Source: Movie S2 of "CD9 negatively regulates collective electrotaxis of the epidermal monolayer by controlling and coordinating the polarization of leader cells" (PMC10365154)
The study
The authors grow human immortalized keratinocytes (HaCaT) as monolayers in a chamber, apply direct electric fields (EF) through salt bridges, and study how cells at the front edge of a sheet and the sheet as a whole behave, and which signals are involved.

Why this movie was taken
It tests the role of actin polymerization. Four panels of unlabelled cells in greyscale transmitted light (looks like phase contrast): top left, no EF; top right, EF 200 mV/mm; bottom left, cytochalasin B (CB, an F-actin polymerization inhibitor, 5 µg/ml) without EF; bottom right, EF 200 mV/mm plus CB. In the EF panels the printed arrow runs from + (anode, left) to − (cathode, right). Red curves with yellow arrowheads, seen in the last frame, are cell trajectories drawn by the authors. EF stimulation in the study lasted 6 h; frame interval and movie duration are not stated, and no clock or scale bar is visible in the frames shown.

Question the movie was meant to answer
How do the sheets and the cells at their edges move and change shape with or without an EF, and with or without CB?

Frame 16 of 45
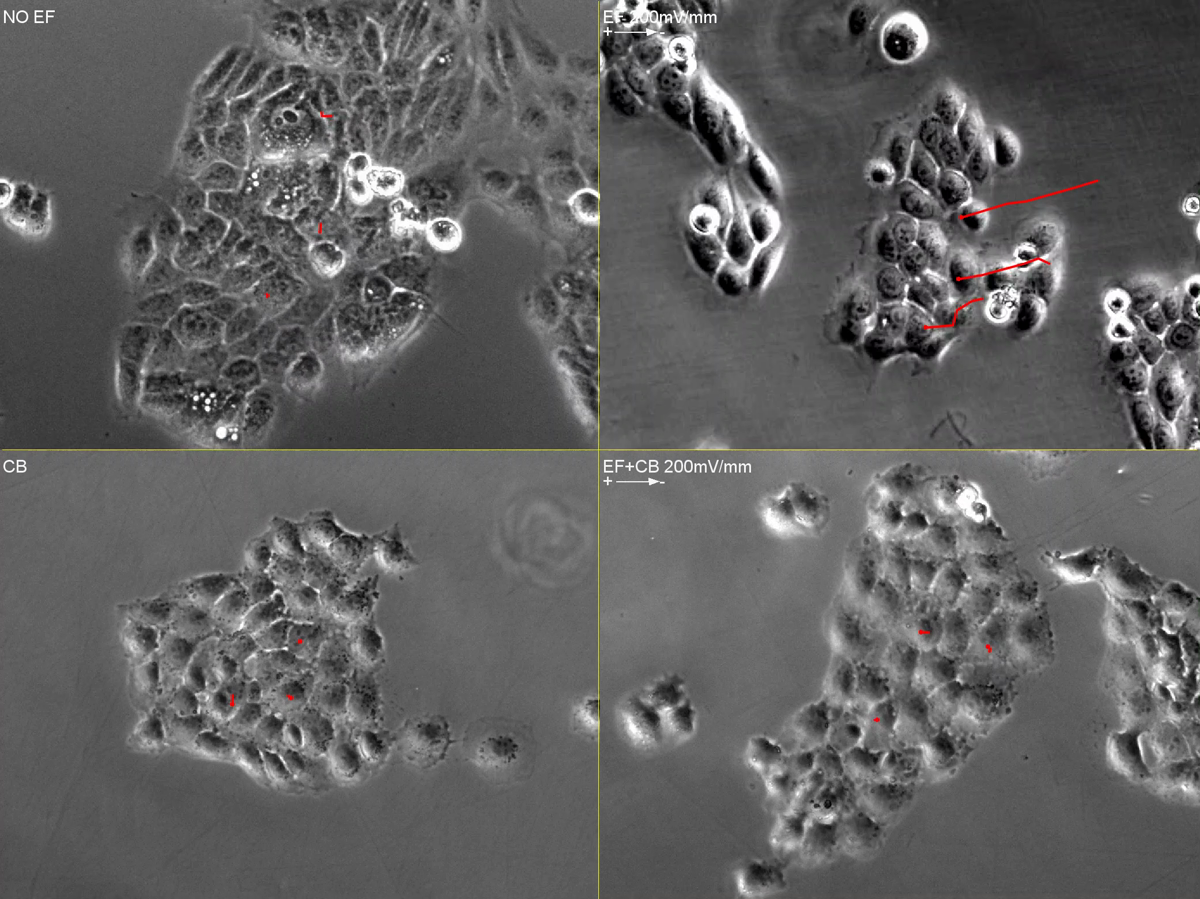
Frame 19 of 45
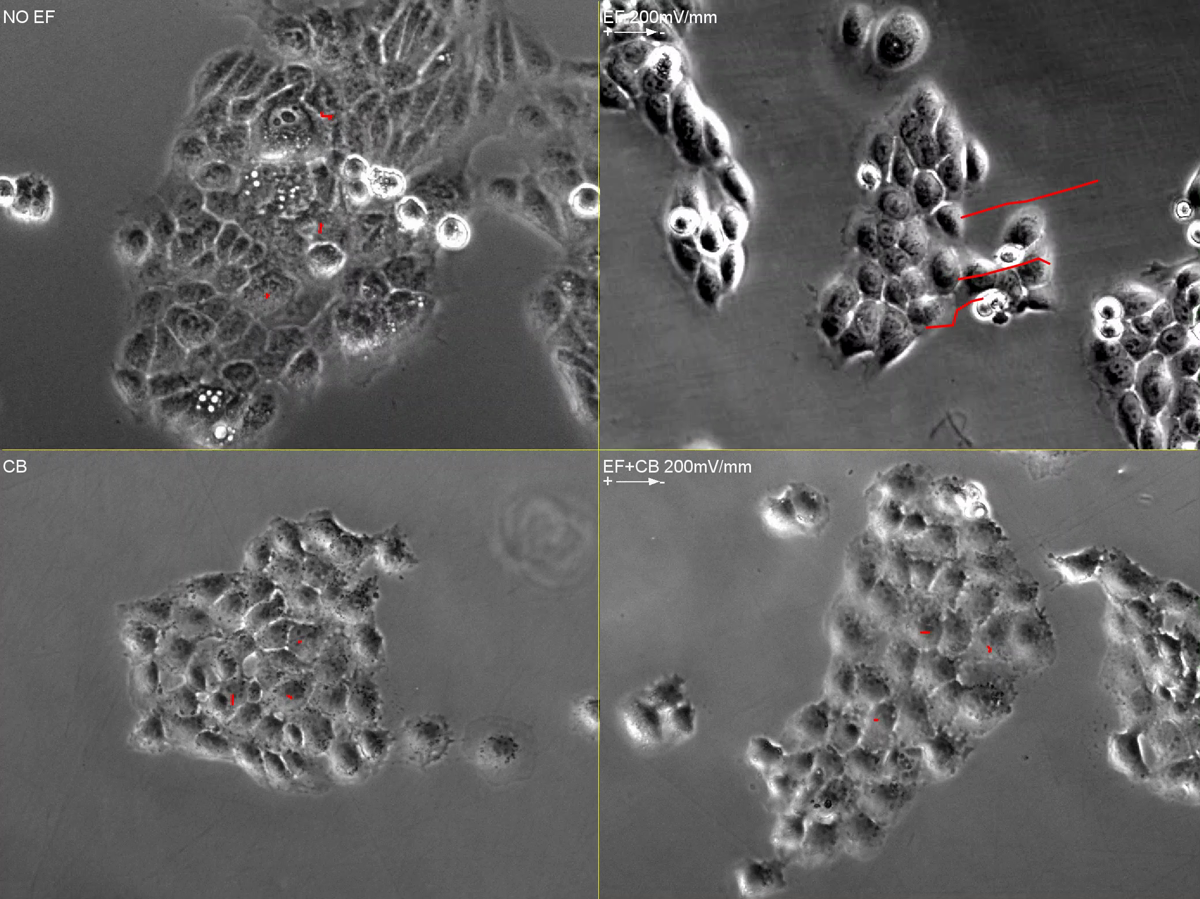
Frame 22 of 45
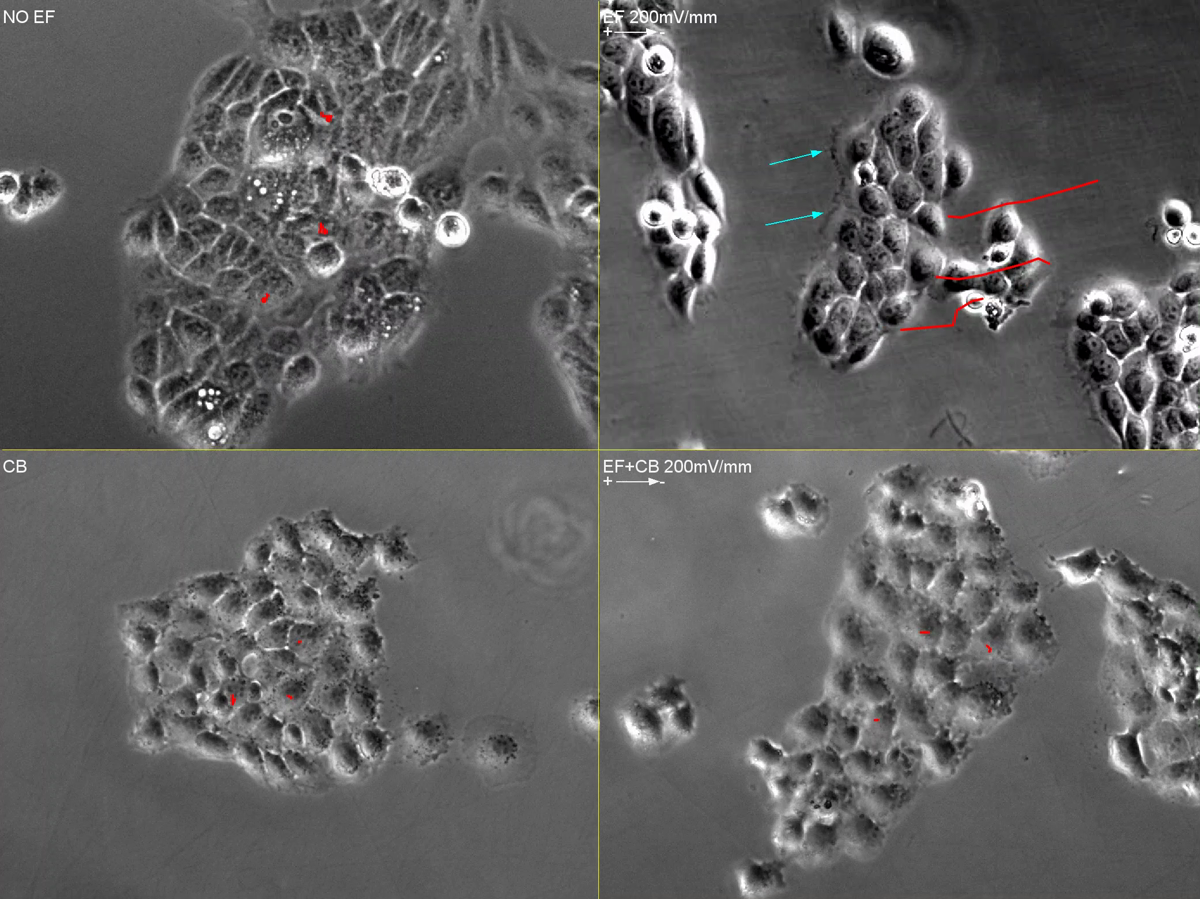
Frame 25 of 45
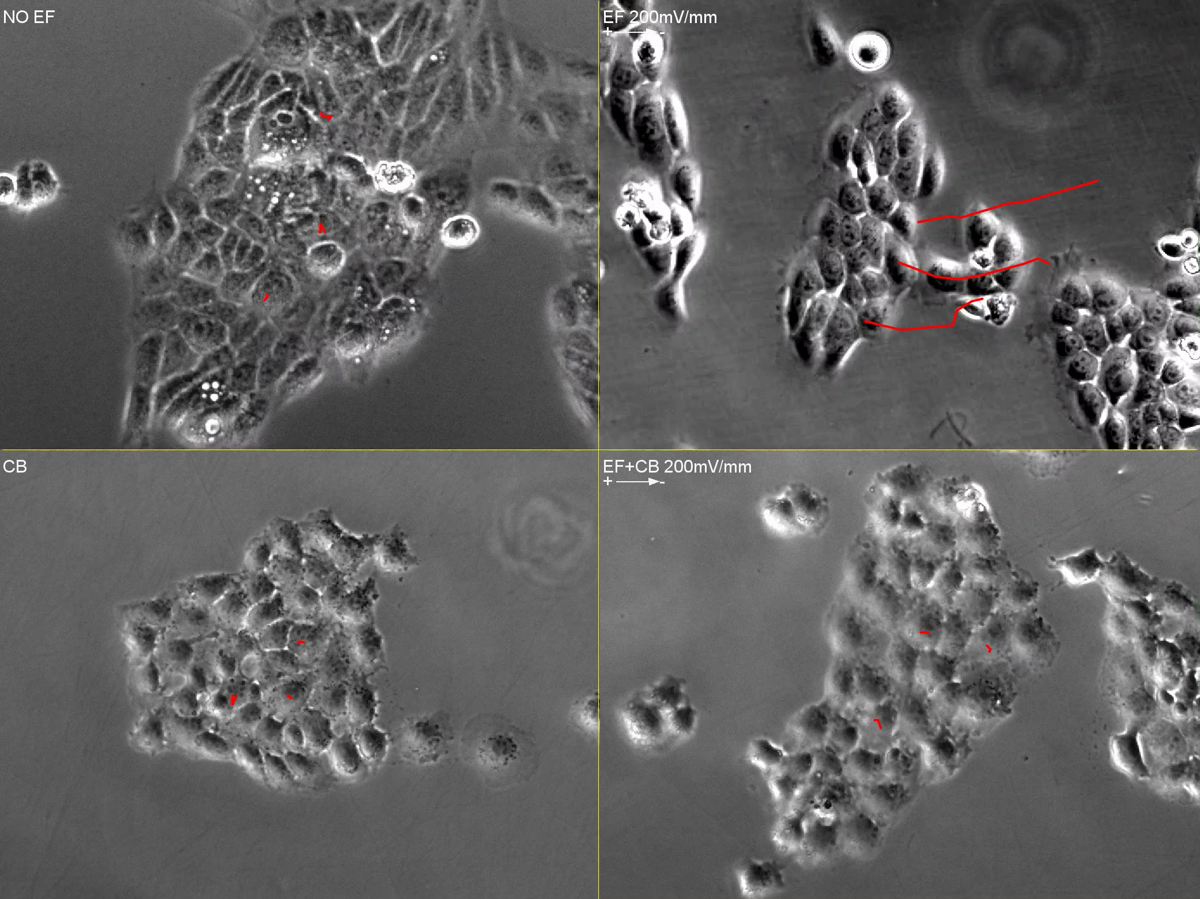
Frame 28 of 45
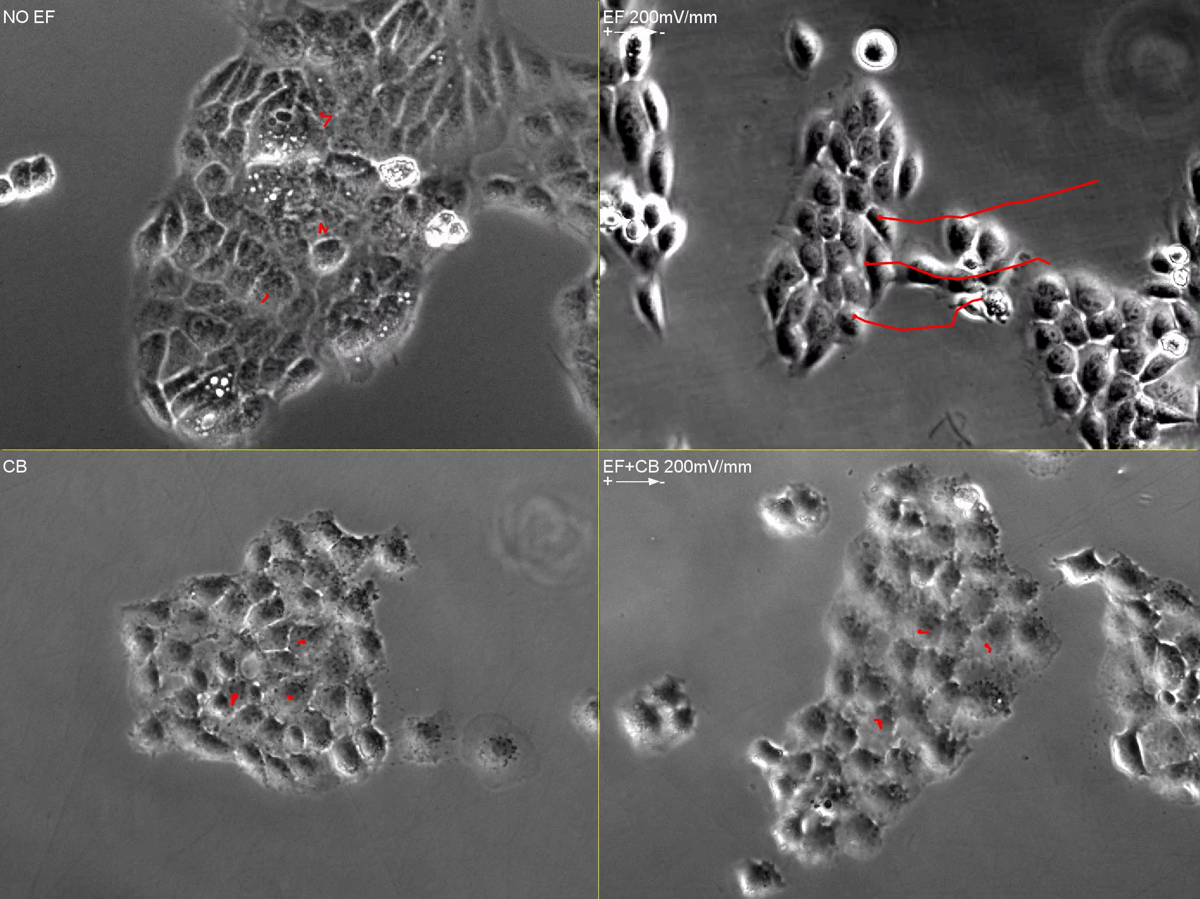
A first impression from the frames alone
A migrating island flows around a nearly stationary cell, tugging it slightly on entry and exit. Frames: the round cell is nearly fixed until the front reaches it, shifts anodally by a fraction of a cell width in frames 16-19, then holds position as a dark core or bright cleft while the island passes. It shifts slightly again in frames 36-45 beside the rear cells. A substrate mark stays fixed. Inference: neighbours exchange contacts around it, and transient adhesion or pushing moves it mainly at the two margins. The sheet would behave as a fluid around this obstacle while remaining cohesive elsewhere. Its identity is least certain in frames 28-32.

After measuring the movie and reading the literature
Moving skin-cell sheet leaves a stuck cell behind
In one film, a sheet of skin cells driven by an electric field takes in a single round cell that does not travel with it, passes on both sides in nearly unchanged order, and leaves it behind, having shifted it by roughly its own width in all; two other round cells met by cells in the same field were moved along instead.

This movie cannot show whether the round cell lies in, above or below the sheet, how firmly it is attached, or what forces act on it. What it shows is a single encounter. In the field-only panel a raft of keratinocytes crawling to the anode meets a round cell that does not crawl. The substrate mark stays put. The round cell is still for 16 frames, is shifted about half its width as the front arrives, then makes no net movement for eleven frames while neighbours pass at 6.5-8 pixels per frame. A kymograph shows one vertical line crossed by slanting ones. The uncertain frames, 28-32, each contain a dark core at the same place, and forward and backward tracks agree. A second shift near the end is read by eye and makes the total close to one cell width. The observation stands.

The interpretation stands only in part. Of seven cells re-tracked on their bodies, four pass above and three below, and all seven keep their row. That does not look like a fluid mixing round an obstacle. Two measurements also go against a neat unzip and re-zip: distances across the passage vary no more than distances within a row, and the lower row slides about 17-22 pixels ahead of the upper one. The weak widening leaves room for a cell lying under or over the sheet.

The pull at the rear is suggestive only. The last cell drops from 7.0 to under 4 pixels per frame beside the round cell and recovers to 7.3. Yet three other rear cells slow as well, while front cells do not. Drag from the obstacle, passed through neighbours, or an ordinary lag of the rear would both fit; cause is untested.

The outcome is not general. Of three round cells met by advancing cells in this panel, one was passed and two were moved along. Differences in attachment could explain this, but nothing here measures it. The three other movies gave no comparable encounter in sampled frames.

The source text read and Figures 1 and 2, of which Figure 2 shows this experiment, do not report it; supplement legends do not either. The nearest paper opened shows mouse keratinocytes bypassing hair follicles by exchanging neighbours. What remains new is one instance with a single cell, in a field, with row order kept. Labelled junctions, confocal depth and traction with anchored and loose obstacles would decide it.

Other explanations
1) Cell lies above or below the sheet: 25%. For: no parting above normal variation, lamella passes it, core looks compressed in 25-31. Against: borders bend round it, clefts flank it. 2) Emerging cell is a different one: 8%. For: changed look in 26-32. Against: core seen in every frame near one point; two tracks agree. 3) Drift or splicing: <2%. 4) Mitotic rounding: 5%; round before entry for over 20 frames, no daughters seen. 5) Slowing of rear cells is not caused by the round cell (general rear lag or island stretching): 50%. For: H, J and G slow as well, front cells do not. Against: R recovers to -7.3 on parting, and the cells nearest it, J and R, slow most.

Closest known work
Nearest opened: PMC7723264 (passages). Mouse basal keratinocytes bypass immobile hair follicles by exchanging neighbours while keeping direction. Same: keratinocyte sheet passes an immobile obstacle. Differs: in vivo, no field, multicellular obstacle. Left as new: a single round cell, an electric field, a small displacement of the obstacle, and row order kept in 7 of 7 tracked cells in one event. PMC12044391 (opened in passages): in a field, faster corneal cells slow on hitting slower ones; single cells, no sheet. PMC11490479 (opened in passages): model of motile and non-motile cells in a monolayer; no field or single anchored cell. PMC8962779 not opened (abstract only). Published MDCK flow past obstacles is recalled from memory and was not retrieved.

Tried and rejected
Template tracking of the round cell jumped to sheet cells at about frame 25; dark-core search jumped at 32 in a check and after 34; backward tracks from 45 fell on the rear cell. First neighbour labels C and F sat on borders and F jumped cells; they were replaced by body tracks. My earlier claim of a gap opening 55-66-53 px and closing is withdrawn as evidence: same-row pairs vary as much. My earlier claim that only the last cell was braked by contact is also withdrawn, because its neighbours slow too. The debris clump is dragged and lost, so it is not a repeat. The lone top cell is passed only alongside.

